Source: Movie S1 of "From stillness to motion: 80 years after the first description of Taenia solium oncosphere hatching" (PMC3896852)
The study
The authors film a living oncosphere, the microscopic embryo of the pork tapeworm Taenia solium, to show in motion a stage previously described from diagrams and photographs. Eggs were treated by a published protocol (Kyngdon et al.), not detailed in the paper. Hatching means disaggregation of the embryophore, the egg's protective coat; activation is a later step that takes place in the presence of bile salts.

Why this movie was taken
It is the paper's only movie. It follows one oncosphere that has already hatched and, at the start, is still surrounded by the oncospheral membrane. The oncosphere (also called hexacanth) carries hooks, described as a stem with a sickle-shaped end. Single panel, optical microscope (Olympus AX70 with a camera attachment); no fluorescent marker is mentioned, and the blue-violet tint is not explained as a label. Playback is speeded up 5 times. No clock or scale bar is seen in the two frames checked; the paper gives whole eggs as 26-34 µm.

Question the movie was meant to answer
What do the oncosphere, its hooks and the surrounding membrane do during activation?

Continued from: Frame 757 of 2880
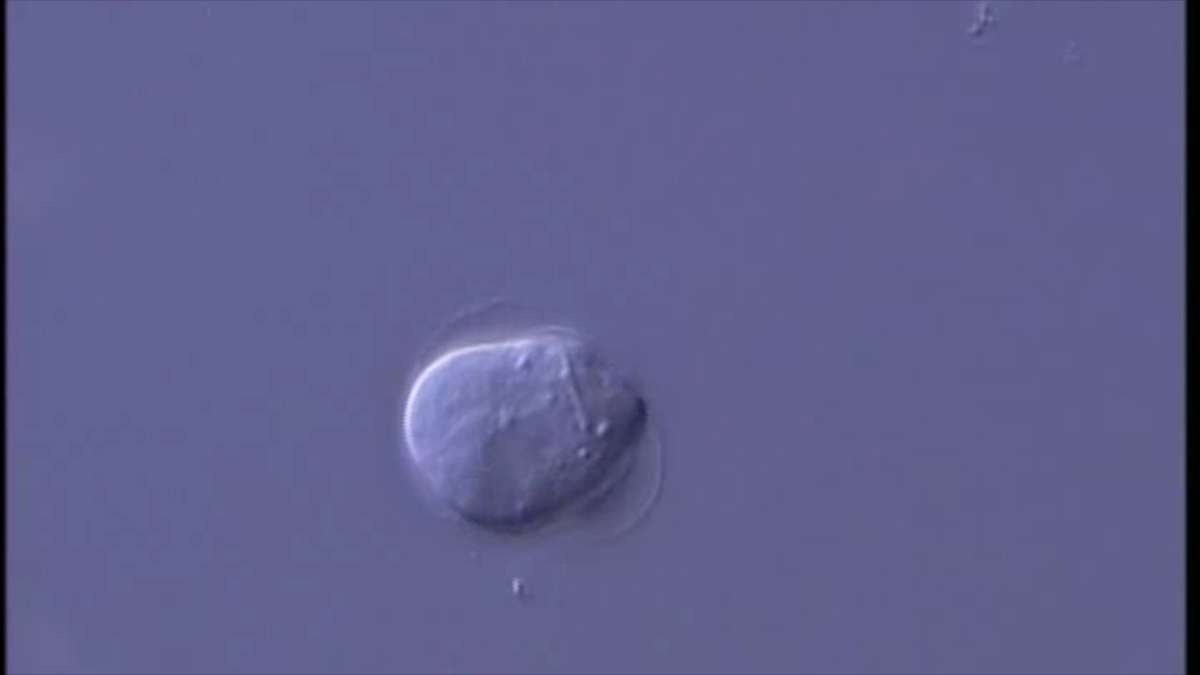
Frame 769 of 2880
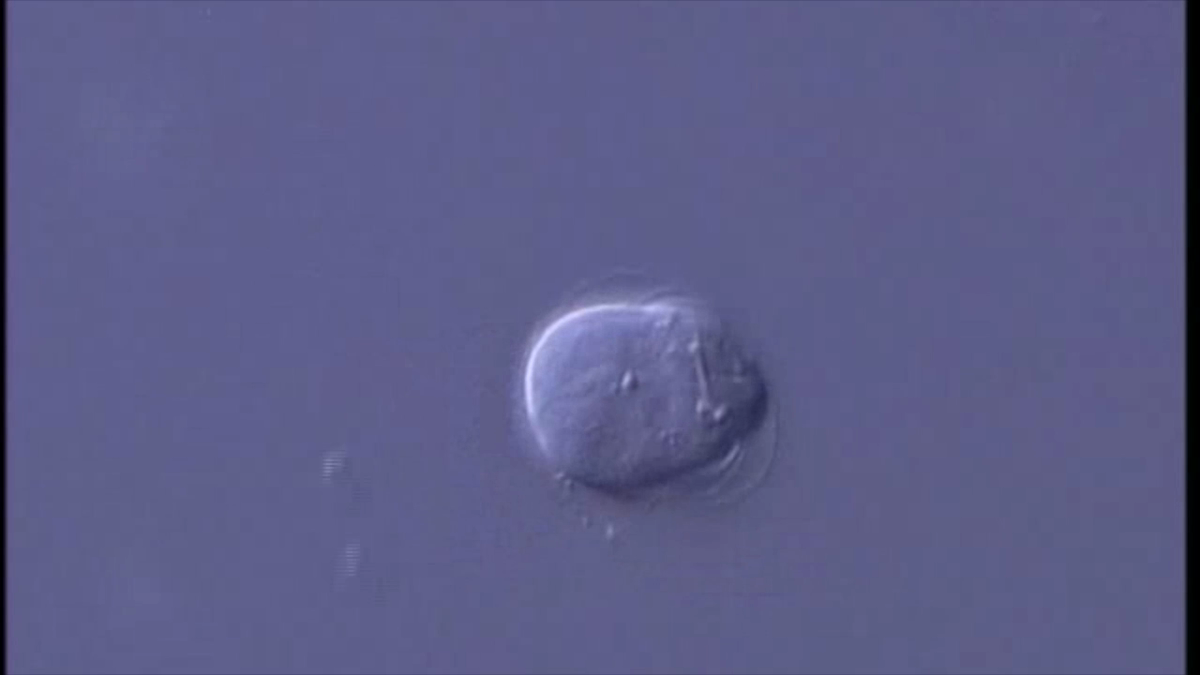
The oncosphere remains enclosed, but its apparent jump is not locomotion: two images of it overlap as one shot dissolves into another, so the elapsed time is unknown. If this is the same larva, as the matching hook and bulge suggest, the body now has a flatter flank, a more upright profiled hook and a more sharply set-off bulge. Muscle contraction during the missing time probably contributed, though roll or refocusing could do the same. Once the dissolve clears, body and hook hold still, so no stroke is seen. Comb-edged particles beside the larva show that the medium nearby is moving while the larva stays put.

The oncospheral membrane still stands off the body, with a low arc over the hook's outer end beneath it that is probably the hook region membrane. Several fine parallel lines now lie between the bulge and the outer arc. They are probably folds in slack membrane, wrinkled by repeated squeezing, though separated layers are possible. No opening is visible.

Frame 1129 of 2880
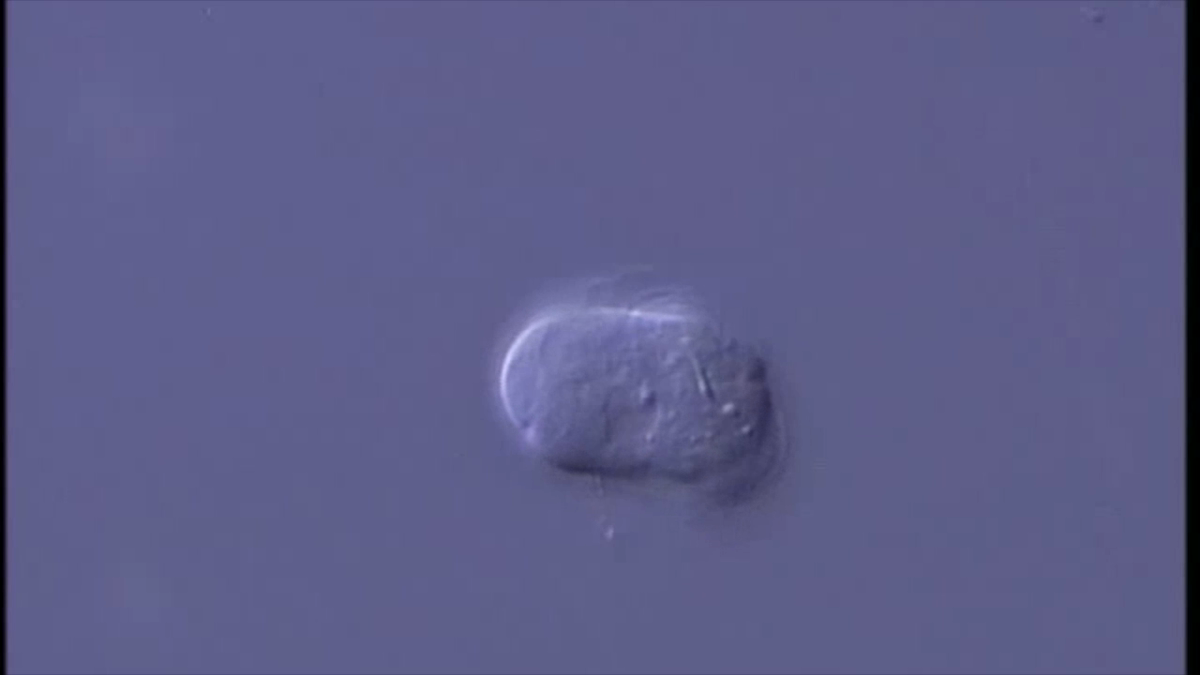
The oncosphere now lengthens and squeezes itself at the waist, first slowly and then strongly. The end away from the hooks advances while the particles beside it stay put, and the body narrows, so this is true elongation. Shallow indentations on opposite flanks deepen into a waist. The hook-bearing half swells into the space under the membrane before the waist smooths out, pinches again more weakly and leaves the body long. Paired indentations fit a ring-like contraction, probably by circumferential muscle, pushing soft tissue toward the hooks. Fine parallel lines appear inside the body beside the waist during the squeeze; they may be muscle bundles or surface folds.

The profiled hook tilts as this half swells, and twice fades almost completely before returning. The tissue probably carries it, with roll or refocusing, as the central granule also fades and partly returns. No separate stroke is clear.

The oncospheral membrane is nearly filled by the swollen lobe, and its fine lines are pressed together there, supporting slack folds being smoothed out. The lobe's edge later blurs, but the outer arc persists and no breach is visible.

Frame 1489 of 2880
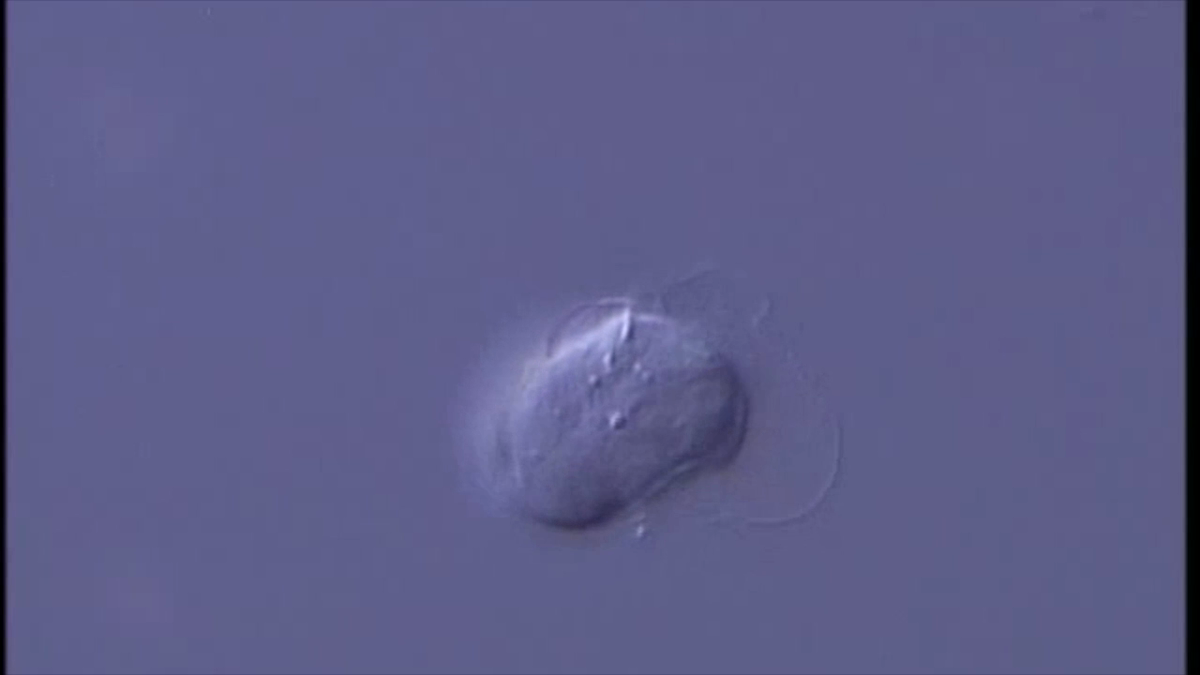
The oncosphere separates from part of its membrane while bending and turning inside it. The outer arc moves steadily outward by about a third of the body length, whereas the nearby end of the body withdraws much less and keeps moving in and out. The gap therefore comes mainly from the membrane being displaced or swelling away, and fluid probably fills it. The flank opposite the hooks caves in several times, making the larva kidney-shaped, then partly refills, before it shortens at the end. This fits repeated contraction on that side.

The profiled hook disappears and returns, then stems appear at different depths and angles, one of them lying near the opposite flank, so body roll clearly contributes. Later, paired stems gather at the flank opposite the cleft, and by the end a sharp blade reaches the body edge. This probably combines roll with hook protraction.

Two envelopes are now clearly apart. A low dome stays attached over the hooks, probably the hook region membrane, while the oncospheral membrane lies as a large, loose sheet beside the body. The sheet's kinked, interrupted outline is the best sign yet of weakening or tearing, though folds leaving focus could look alike. The larva has not clearly escaped.

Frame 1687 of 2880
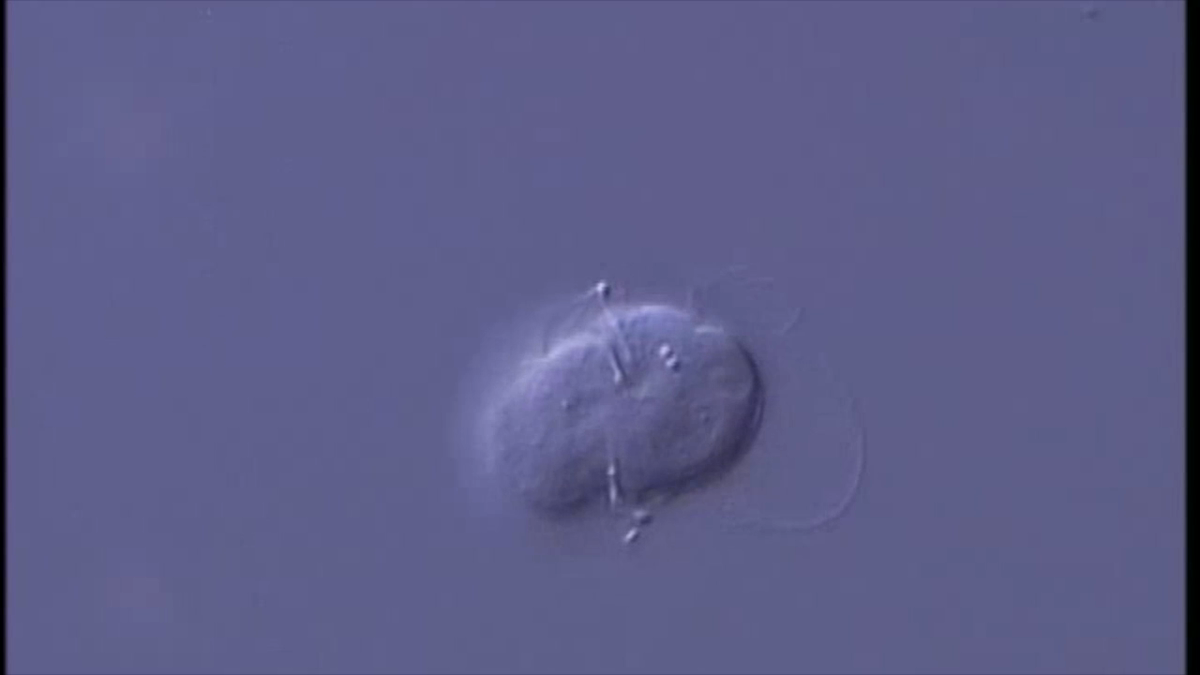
The oncosphere is now working its hooks in repeated strokes. The hook under the small dome pushes outward four times, roughly every 50 frames, and draws back in between; the two longest strokes carry its tip well beyond the body edge, and it ends protracted and tilted. A second stem lies beside it, so this is probably one lateral pair. The body also shortens and lengthens in cycles of similar length. Since the hook withdraws both while the body is compact and while it is long, squeezing alone does not set its position; muscles on the collar and base probably add their own pull.

At the opposite flank another slender hook appears, and at times its blade tip comes out beyond the body edge as a bright dot, clearly so near the start, again later and at the end. This is probably the other lateral pair making strokes, with focus adding to its coming and going. Paired refractile dots between the two sides are probably median stems seen end-on, meaning the hook pole now faces us.

The dome, probably the hook region membrane, is drawn into a tent by the extended hook and sinks as it withdraws. The loose oncospheral membrane beside the body barely changes, and neither piercing nor escape is clear.

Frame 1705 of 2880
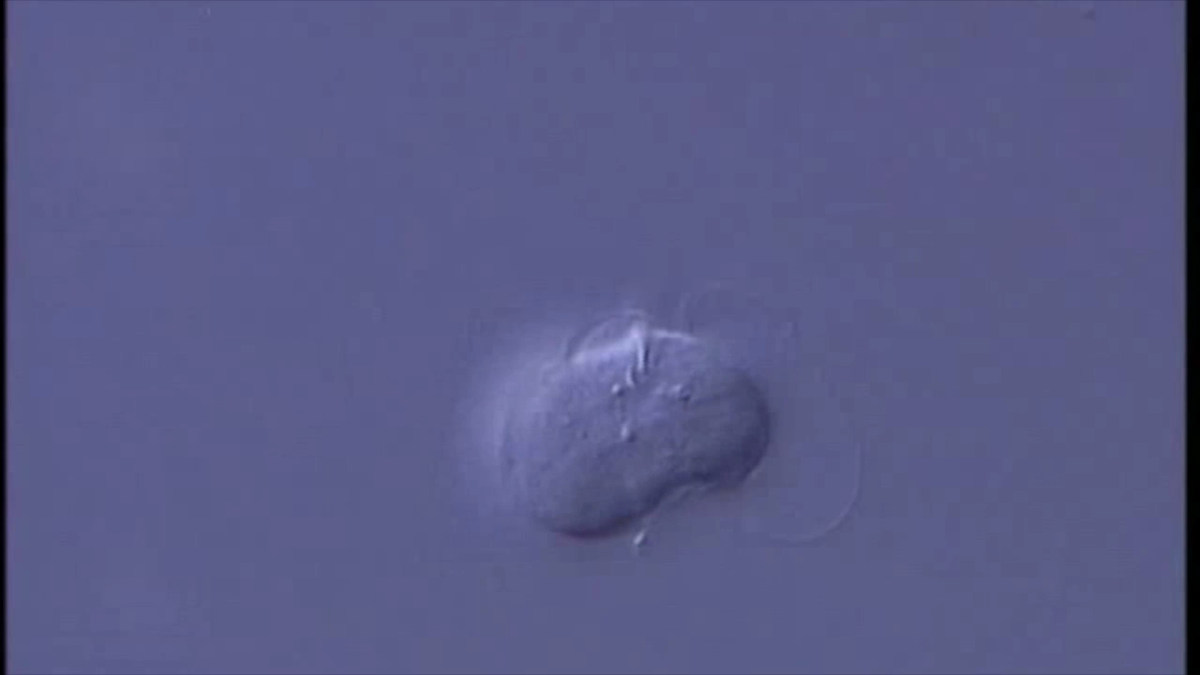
The oncosphere ends this hook stroke with a whole-body movement followed by retraction. At first the body shifts away from the extended hook while the loose membrane sheet stays put. Hook tip and inner end move together, so this early inward displacement is mostly transport with the body. Then the tip drops almost to the body edge, and the stem becomes more upright and looks shorter. A rigid hook cannot shorten, so it is probably also pivoting out of the focal plane as its muscles retract it.

The opposite flank changes shape abruptly as its hook vanishes, then sinks into a deepening cleft. Local muscle probably contracts there. The hook may have withdrawn or rolled out of focus; new refractile dots and the changing paired dots favour some roll. The field dims and recovers just after the abrupt change, so a short gap in the footage cannot be excluded.

The dome over the hooks, probably the hook region membrane, goes from a sharp tent to a low, rounded shape as the hook withdraws. The stroke seems to have stretched it without visibly tearing it. The oncospheral membrane, the loose sheet beside the body, takes no part in this.

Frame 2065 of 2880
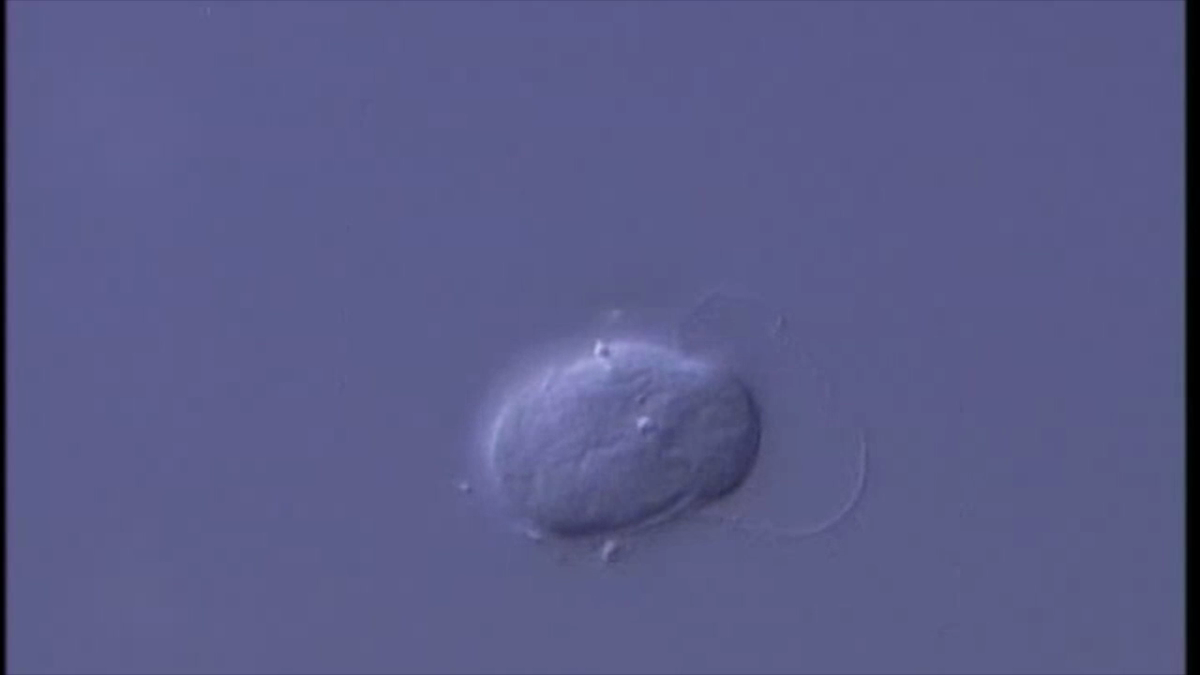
The oncosphere keeps cycling its hooks, making about five or six more strokes, one roughly every 45 frames, rather than a single one. In each, the stem swings and slides outward, the collar nears the body edge and the curved blade arches outside, then the hook draws back or tilts away. The hook on the opposite flank also comes out at least once. The body lengthens and shortens about every 50 frames, but out of step with the hook tip, so the stem muscles are probably not simply driven by body squeezing. In T. solium, active, rhythmic movement is the sign used to confirm activation (PMC3024966).

Late in the interval the stems vanish and only a bright point, probably the collar or blade, remains at the body edge, so the hooks have withdrawn or turned end-on. At the same time the waist begins to pinch from both flanks and relax, leaving a smooth oval at the end.

The dome over the hooks is tented by the strokes, then is no longer seen once the stems are gone. It may be opened, displaced or out of focus; no torn edge is resolved. The oncospheral membrane persists as loose, interrupted arcs beside the body and a thin line along the opposite flank, and the larva has not moved clear of it.

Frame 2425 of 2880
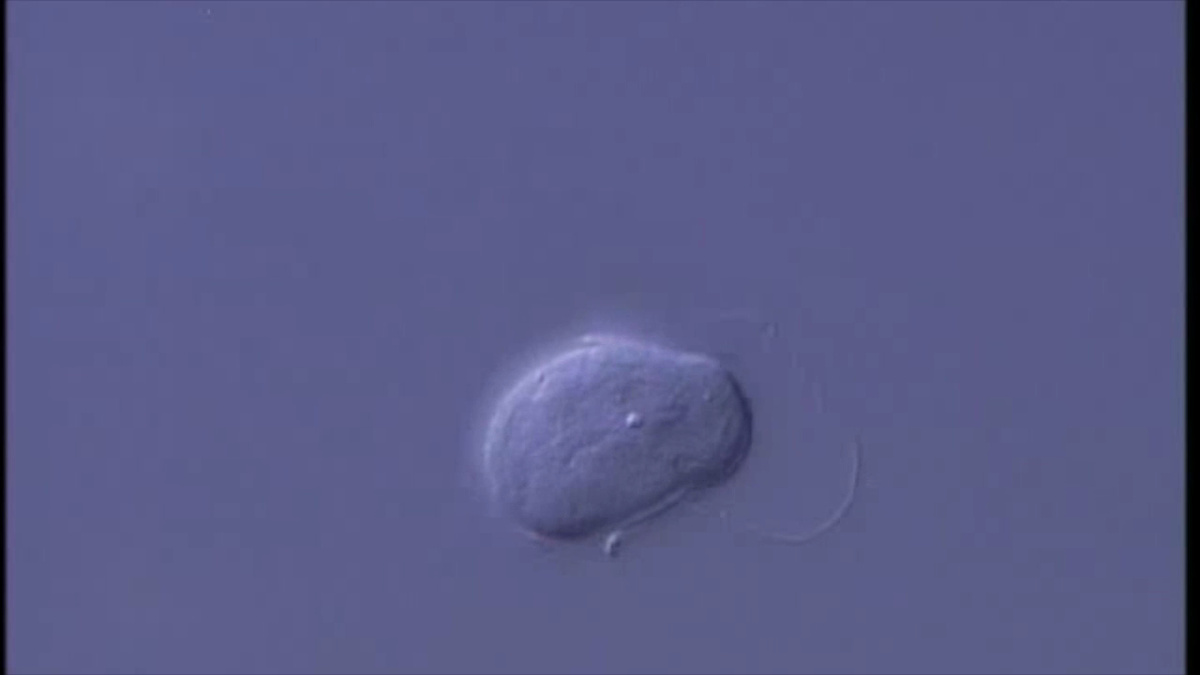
The oncosphere now squeezes its waist again and again without escaping. Opposite flanks sink in together and set off the narrow end as a lobe, then the body refills to a smooth oval; at least five squeezes occur, some only tens of frames apart, with a longer relaxed spell in between. The squeeze is often deeper on the flank nearer the protruding hook, again suggesting circumferential muscle whose tension shifts around the waist.

The hook still moves. A bright collar at the body edge and a separate blade tip beyond it come into view together and vanish together, about eight times. This fits repeated protraction with the middle of the blade out of focus, although roll could also lift the hook in and out of the focal plane. Its appearances do not follow the waist squeezes, so the two movements are probably driven separately. Refractile dots inside also move and change in number, as expected if some tissue is turning.

The oncospheral membrane's loop near the cleft lowers and fades, perhaps collapsing or leaving focus. Its outer arc and the line along the opposite flank persist. The larva remains beside this loose sheet, so even if the membrane is open, contraction has not yet carried the body clear.

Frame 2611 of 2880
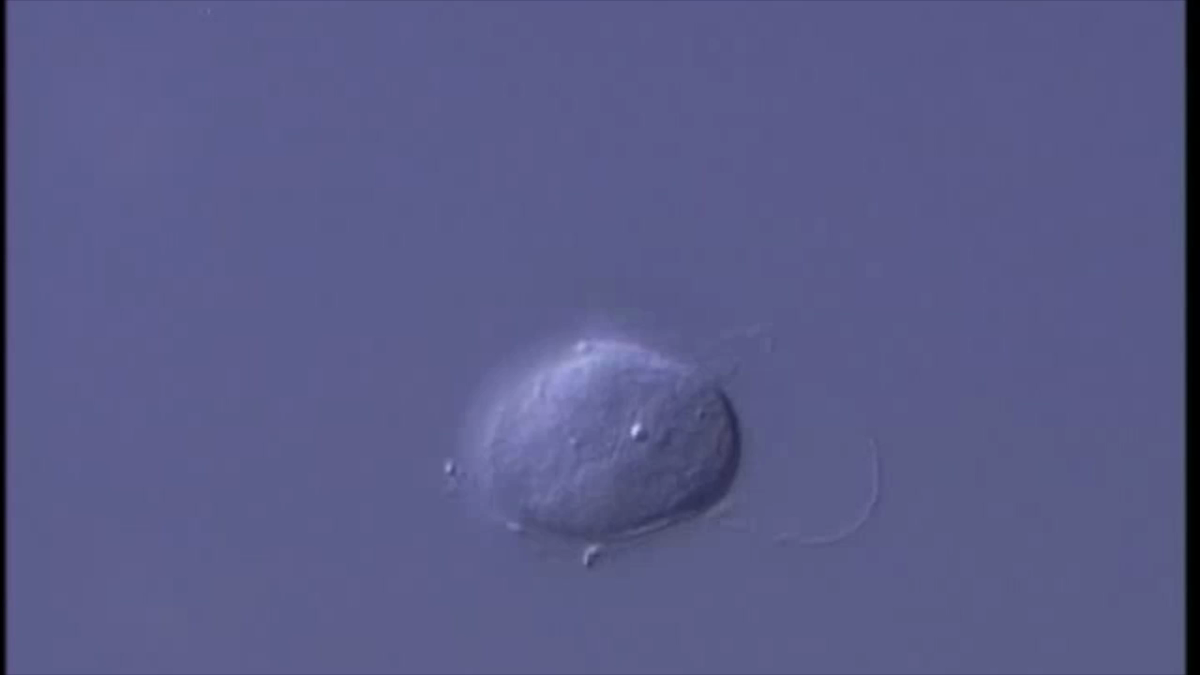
The oncosphere repeats its waist squeeze about every 40 frames, four times here, and relaxes each time, so this is a recurring cycle rather than a held posture. Opposite flanks pinch in deeply to set off the narrow end as a small lobe, narrowing the neck by almost a third in the first squeeze; the lobe then refills. A shallower pinch and two more deep ones follow before the body becomes a shorter, smooth oval. Ring-like muscle probably drives this, pushing soft tissue between the two ends.

The hook appears less often than before. Its collar and blade tip come out at the body edge only two or three times and are absent during the deepest squeezes, so protraction is probably waning, or the hook pole is turning out of focus. Small particles around the wider end and just outside the membrane-bordered flank stay outside the body and are probably debris rather than hook tips.

The oncospheral membrane's outer arc drifts outward, mostly late, widening its gap from the narrow end. This fits loose membrane being displaced, perhaps by body movement or fluid flow, but the line along the flank remains and escape is still incomplete.

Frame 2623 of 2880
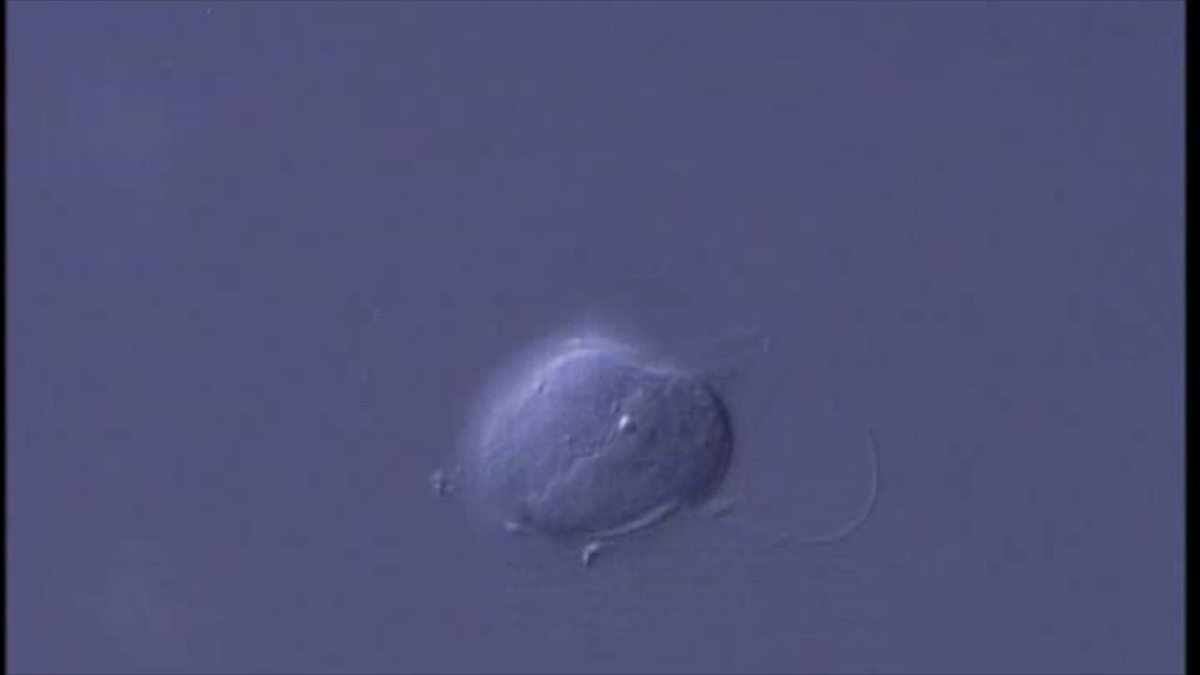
The oncosphere starts another waist squeeze, which strengthens the idea of a recurring contraction cycle. Both flanks sink in progressively behind the narrow end and turn the smooth oval into a broad body with a small blunt lobe. The narrow end's edge draws back, the large refractile granule moves inward with it, and the wider end bulges slightly outward. Ring-like muscle is therefore probably tightening and pushing soft tissue toward the wider, hook-bearing end.

No hook stroke is visible. One bright point at the wider end fades, and another moves outward and breaks into a small cluster, so it is probably debris. The comma-shaped particle outside the flank stays almost still while the body changes shape; it has long lain outside the body and is probably debris held near the membrane rather than a hook tip.

The oncospheral membrane's line along that flank stands out more as the body sinks away from it, while the outer arc stays put. The squeeze is not yet shedding the membrane.

